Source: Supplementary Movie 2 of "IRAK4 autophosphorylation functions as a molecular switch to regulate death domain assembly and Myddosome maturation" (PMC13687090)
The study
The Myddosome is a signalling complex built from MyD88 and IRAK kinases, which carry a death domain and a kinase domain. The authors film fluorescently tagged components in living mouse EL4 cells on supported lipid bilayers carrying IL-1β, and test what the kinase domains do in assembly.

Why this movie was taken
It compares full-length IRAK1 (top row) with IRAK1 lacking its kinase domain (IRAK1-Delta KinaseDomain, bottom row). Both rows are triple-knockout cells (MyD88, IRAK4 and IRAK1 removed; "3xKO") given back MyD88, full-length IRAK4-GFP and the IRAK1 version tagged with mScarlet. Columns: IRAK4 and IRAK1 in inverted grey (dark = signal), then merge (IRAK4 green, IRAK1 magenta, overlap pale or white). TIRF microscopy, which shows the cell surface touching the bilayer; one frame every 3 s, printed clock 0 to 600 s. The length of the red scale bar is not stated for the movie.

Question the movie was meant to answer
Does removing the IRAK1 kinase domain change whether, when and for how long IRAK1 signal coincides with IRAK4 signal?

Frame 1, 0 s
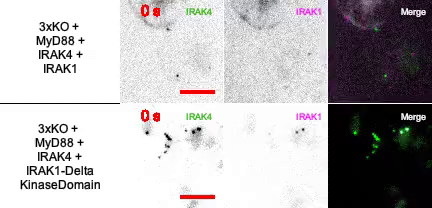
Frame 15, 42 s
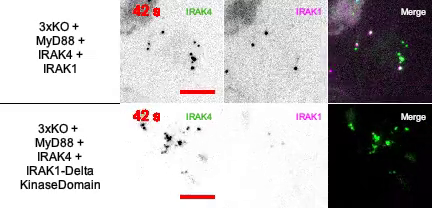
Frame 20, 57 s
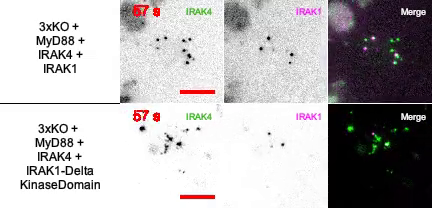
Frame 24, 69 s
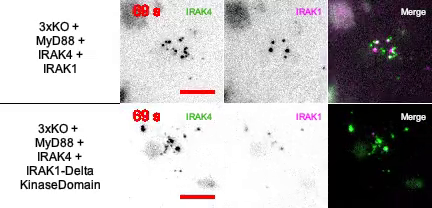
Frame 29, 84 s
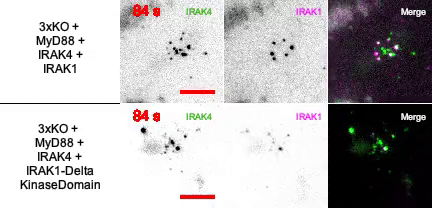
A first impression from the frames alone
A second stranded IRAK4 assembly stays almost fixed for about 10 min, and its IRAK4 seems to refill after another footprint passes over it. Seen: at 0 s two IRAK4-IRAK1-ΔKD assemblies lie under a diffuse footprint. The footprint is largely gone by about 33 s and IRAK1-ΔKD fades, yet one IRAK4 punctum stays almost in place through nearly the whole movie. Its IRAK4 looks weak near 342 s. A diffuse footprint lies over or beside it at 360-375 s, and it looks stronger from about 384-393 s and in many frames to 582 s, then is faint at 600 s. Known: receptors bound to ligand on a fluid bilayer should diffuse or be carried by the cell. Inference: an immobile ligand-receptor patch, perhaps in membrane left behind, persists without a visible cell and may be re-occupied by a later cell. The notes treat this only as an isolated punctum, and it is independent of the stationary pair. Alternatives are a bilayer defect or stuck debris, or the same cell returning with a closer TIRF contact.

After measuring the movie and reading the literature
A fixed signalling spot brightens without a visible footprint
One isolated IRAK4 spot stays within about a tenth of a micrometre for ten minutes while fading about five-fold, then briefly brightens about two-fold more than two minutes after a faint contact patch had passed, so the movie does not show a footprint or second cell refilling it.

What cannot be tested comes first: membrane, MyD88 and ligand are not shown, so this movie cannot say whether the spot was abandoned or whether a different cell came by. The tests it does allow speak against the reader's refilling story.

Myddosomes usually gather at the centre of the cell-bilayer contact. In the one IRAK1-ΔKD field, one IRAK4 spot did not join. It is found in 201 of 201 frames with scatter of about 0.4 pixel, roughly 60 nm if pixels are native. Some slow shared drift remains. At 0 s it carried IRAK1-ΔKD and had a neighbour, which moved towards the main cluster. The haze over them was gone by about 15 s.

IRAK4 fell from 2803 to about 490 units. Haze touched the spot at 360-375 s, as reported, and IRAK4 went from 477 to about 700. A third to a half of other window positions show a change as large. The clear rise came at 501-519 s, to 1333 units, with no haze. IRAK1-ΔKD followed 12-24 s later and flickered. Two other fixed spots were dimming, so this was not a lamp change.

Among five other movies, two contain comparable outliers. Of four isolated spots followed in all, two rose late. In Movie 7, two minutes of haze did not clearly raise a fixed kinase-dead IRAK4 spot, but saturation could hide a rise, and the spot faded once the haze left, which suggests contact matters. It later became almost invisible and returned without haze, perhaps as a new arrival. One dim Movie 3 spot read brighter under haze, unreliably. So no clear footprint-driven refill was found, but a weak effect is not excluded.

The likeliest account is ordinary. The group reported that Myddosome components do not exchange over 60 s and proposed that some Myddosomes sit in separate protrusions of the same cell. Supplementary Fig. 1a and 1h show long-lived, nearly still tracks in other conditions; main Fig. 1h, the matching condition, was not available. Membrane below the display floor is invisible, so "no visible cell" is not "no cell". Bleaching, loss, changed contact or new assembly at the site are all inference.

What is left as new is one sequence, IRAK4 then IRAK1-ΔKD, at one old site. An IRAK1 lag is already known. The finding is a true fixed outlier with an unsupported cause, and I score it low.

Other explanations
(1) New IRAK4, then IRAK1-ΔKD, at a persisting receptor-MyD88 seed, or a new small assembly landing on the site: 20%. For: order, fixed centroid, no lamp step. Against: one event, MyD88 unseen, no exchange by FRAP.
(2) A second cell or returning footprint refills an abandoned patch (reader's idea): 8%. Against: step at 381 s ordinary; large rise without haze. In Movie 7, haze at 210-330 s left IRAK4 at 2338-2607 versus 2398-2433 just before. That test is weak: saturation under the haze was not measured and would hide a rise, and the spot faded when the haze left (1673 at 330-360 s, 611 at 390-420 s), which suggests that contact matters. A dim Movie 3 spot (181,198) read 930 at 30-60 s under haze against 330 before, but its background subtraction there swings below zero.
(3) Bilayer defect pinning a real assembly: 10%; predicts fixity, untestable without ligand FRAP.
(4) Inert debris: under 5%; the spot carried IRAK1 at 0 s and regained both colours.
(5) Display or compression artefact: under 5% for the spot, since other fixed spots fall as it rises; absolute intensities stay unreliable.

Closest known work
Nearest: PMC10561168 (opened at passages): Myddosomes merge and split, proposed to sit in separate protrusions or contact zones. Same: explains a stray spot beside a cluster. Differs: MyD88 passages only, no 10-min fixed outlier with IRAK4 regain in what I read. PMC8105725 (opened at passages): MyD88, IRAK4 and IRAK1 recover under 20% in 60 s of FRAP; IRAK1 follows MyD88 by 41 ± 37.5 s, so an IRAK1 lag is itself known. PMC9963302 (not opened, abstract opening): TCR microclusters released in vesicles, a distant precedent. PMC13687090 (opened): source. Left as new: only the late IRAK4-then-IRAK1-ΔKD signal at one old fixed site, cause unknown.

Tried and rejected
Rise after the 360-375 s footprint: small, not exceptional. Lamp or display step at 501 s: other fixed spots fall. Drift causing the rise: centroid constant. Haze-driven refill elsewhere: no clear case, one ambiguous Movie 3 spot, and Movie 7 a weak counter-case. The Movie 7 spot almost vanished at frames 160-166 with mobile spots nearby, so its late rise may be a new arrival. Scale-bar edges picked up in Movie 1 discarded. Crowded ring in Movie 7 row 3 not pursued. Not run: saturation under haze in Movie 7; comparison of the look-alike top rows of Movies 1 and 2; Movie 6.

